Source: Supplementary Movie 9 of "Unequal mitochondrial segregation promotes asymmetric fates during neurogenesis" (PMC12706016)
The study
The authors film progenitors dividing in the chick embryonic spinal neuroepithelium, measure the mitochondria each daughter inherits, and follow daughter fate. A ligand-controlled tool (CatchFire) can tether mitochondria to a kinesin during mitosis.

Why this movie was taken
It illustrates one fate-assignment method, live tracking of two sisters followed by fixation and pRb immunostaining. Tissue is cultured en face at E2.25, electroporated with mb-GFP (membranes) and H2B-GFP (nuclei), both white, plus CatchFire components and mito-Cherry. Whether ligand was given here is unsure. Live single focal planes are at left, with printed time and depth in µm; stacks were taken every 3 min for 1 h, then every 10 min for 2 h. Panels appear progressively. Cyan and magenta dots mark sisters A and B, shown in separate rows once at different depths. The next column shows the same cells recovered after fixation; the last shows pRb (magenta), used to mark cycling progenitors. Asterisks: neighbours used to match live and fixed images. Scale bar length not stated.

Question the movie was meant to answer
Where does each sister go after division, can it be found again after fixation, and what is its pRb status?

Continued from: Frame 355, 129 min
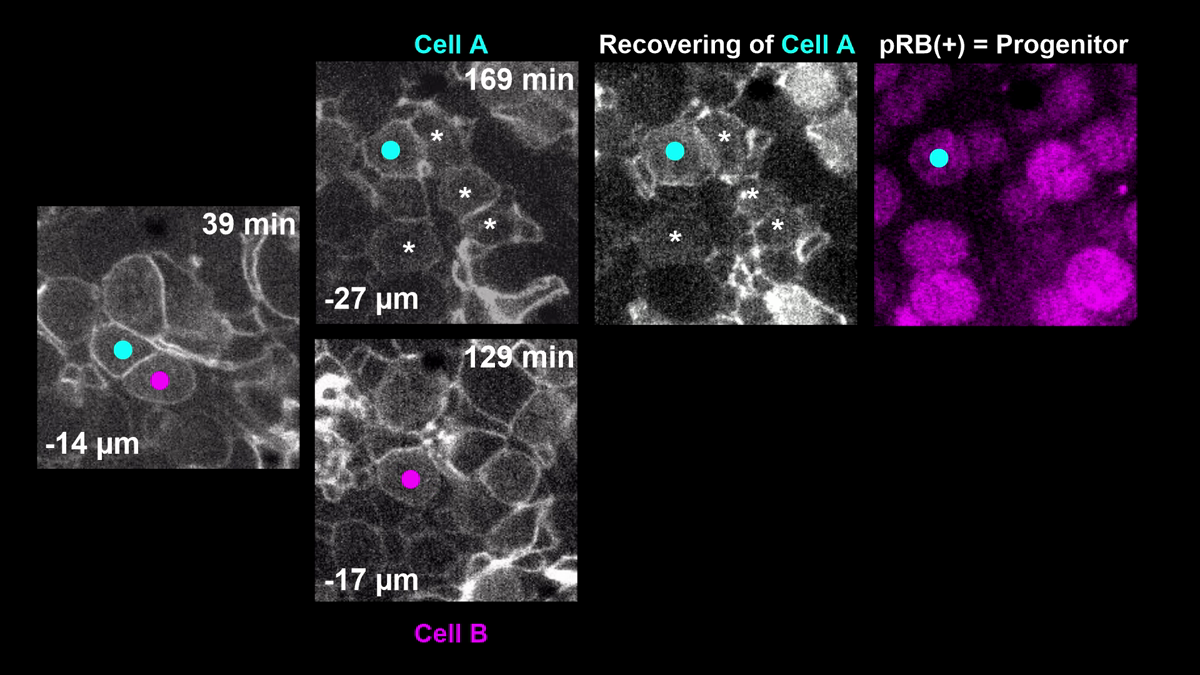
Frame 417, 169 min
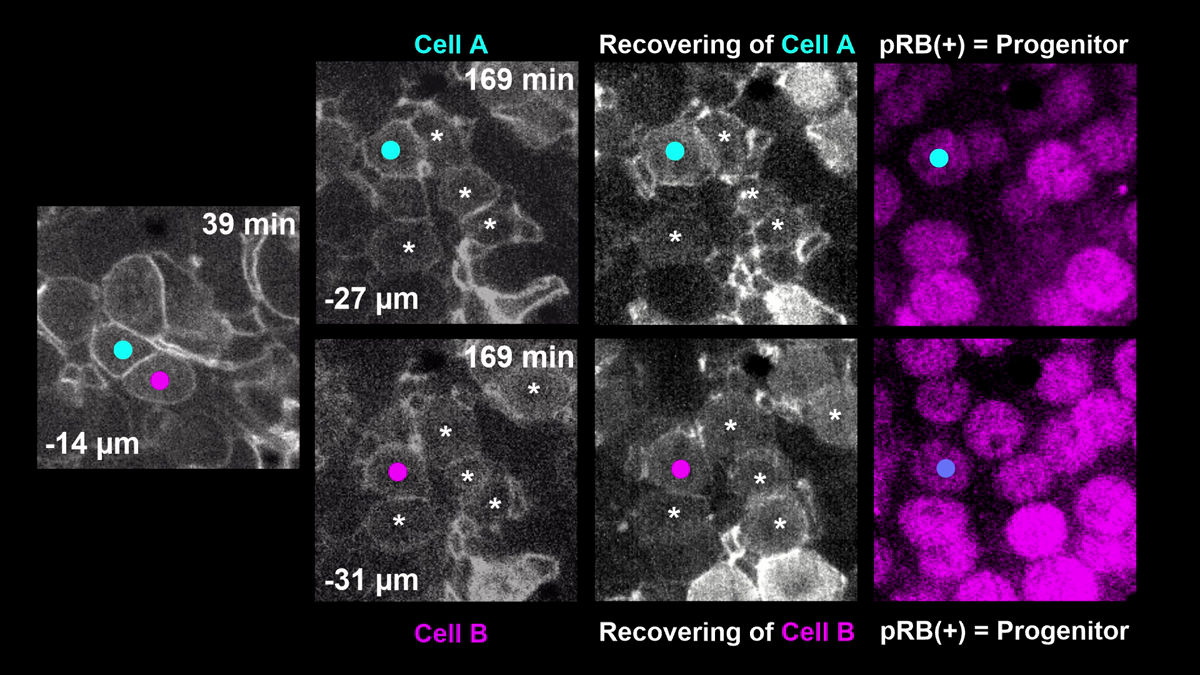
Cell B appears to have re-entered the cell cycle like A, so this was probably a symmetric division producing two progenitors. After fixation, B's nucleus, matched through five asterisked neighbours, carries weak pRb signal above the dark internuclear gaps, and the authors score it positive. As with A, most neighbours stain more strongly. Recent restriction-point passage could explain this in both sisters, but so could depth or scoring threshold. In the companion movies, sisters scored negative show no nuclear stain above background, so a visible nucleus, even a dim one, supports the positive call.

B's soma first held at -17 µm to 139 min, then descended to -23, -27 and -31 µm by 169 min, about 0.5 µm/min, so its lag ended. A's plane also dropped about 5 µm from 139 to 149 min, so tissue or focus drift may explain that shared step. Measured against A, B still goes from 6 µm shallower at 139 min to 4 µm deeper at 169 min, about 0.3 µm/min. At 159 min the sisters lie nearly level, side by side and sharing a membrane. Depth order therefore did not separate their fates. Without displayed mitochondria, this pair cannot test how inheritance affects fate.

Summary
In the chick spinal neuroepithelium, progenitors divide near the apical surface. Daughter somata then move basally and either re-enter the cell cycle, phosphorylating Rb, or exit it as neurons. Here one division ends at 0 min, with A and B sharing an mb-GFP interface and their chromatin still compact. By 6 to 12 min their chromatin has decondensed and A has become polygonal. They share one plane until 39 min (-14 µm), with neighbours still dividing in their plane at 30 to 36 min, and are staggered by 49 min (A -16 µm, B -12 µm). If more negative depth means more basal, A leads by 3 to 7 µm until 149 min, reaching -27 to -28 µm by 149 to 169 min. B stays near -12 µm until 59 min, reaches -17 µm by 109 min and holds there to 139 min, then drops to -31 µm, drawing level with A at 159 min and overtaking it by 169 min. Neither divides or fragments. After fixation both nuclei carry weak pRb signal, scored positive. The pair therefore probably came from a symmetric progenitor division, with crowding a plausible but untested driver of the movement.

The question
The movie answers this mostly clearly. Both sisters move deeper, as the 39, 49 and 169 min live frames show; the direction is probably basal, although the depth reference is not stated and no depth is given before 39 min. Both are found again after fixation: the 169 min views match the recovered views through four asterisked neighbours for A and five for B, with modest distortion. The last column gives both as pRb-positive. Both nuclei are dimmer than most neighbours and no threshold is shown, but both stand clearly above the gaps, whereas sisters scored negative in the companion movies show no nuclear stain. As one pair without visible mitochondria or confirmed ligand, it demonstrates the method but does not test whether mitochondrial inheritance affects fate.

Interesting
The sisters probably remain neighbours for almost three hours. At 159 min they lie side by side in nearly the same plane, and at most earlier times a profile at B's position touches A in A's plane. Prolonged contact could allow signalling between them, such as Notch. I am fairly sure of the contact but not of any signalling; the full stacks, with a junction marker and a Notch reporter, would test both.

Both sisters stain weakly for pRb. In E3 chick spinal cord, newborn progenitors all become pRb-positive only by 4.5 to 6 h after mitosis (PMC12852696), so if they were fixed near 3 h, both may be early, having inherited a similar cell-cycle state. I am unsure, since the fixation delay is not given and depth, antibody penetration or basal staining could explain the weak stain. Depth-corrected pRb/Rb ratios in many pairs, with a live CDK2 sensor and EdU, would test this.

B lags and then overtakes A, yet both receive the same score. In the companion movies, two sisters both scored as neurons end about 15 µm apart, and in a mixed pair the neuron ends about 16 µm deeper than the progenitor. Early nuclear position may therefore depend on local crowding more than on fate. Confidence is low from one pair of each kind and chosen planes. Measuring nuclear centres in many pairs against fixed tissue landmarks, with apically directed nuclear movement blocked in neighbours, would test it.

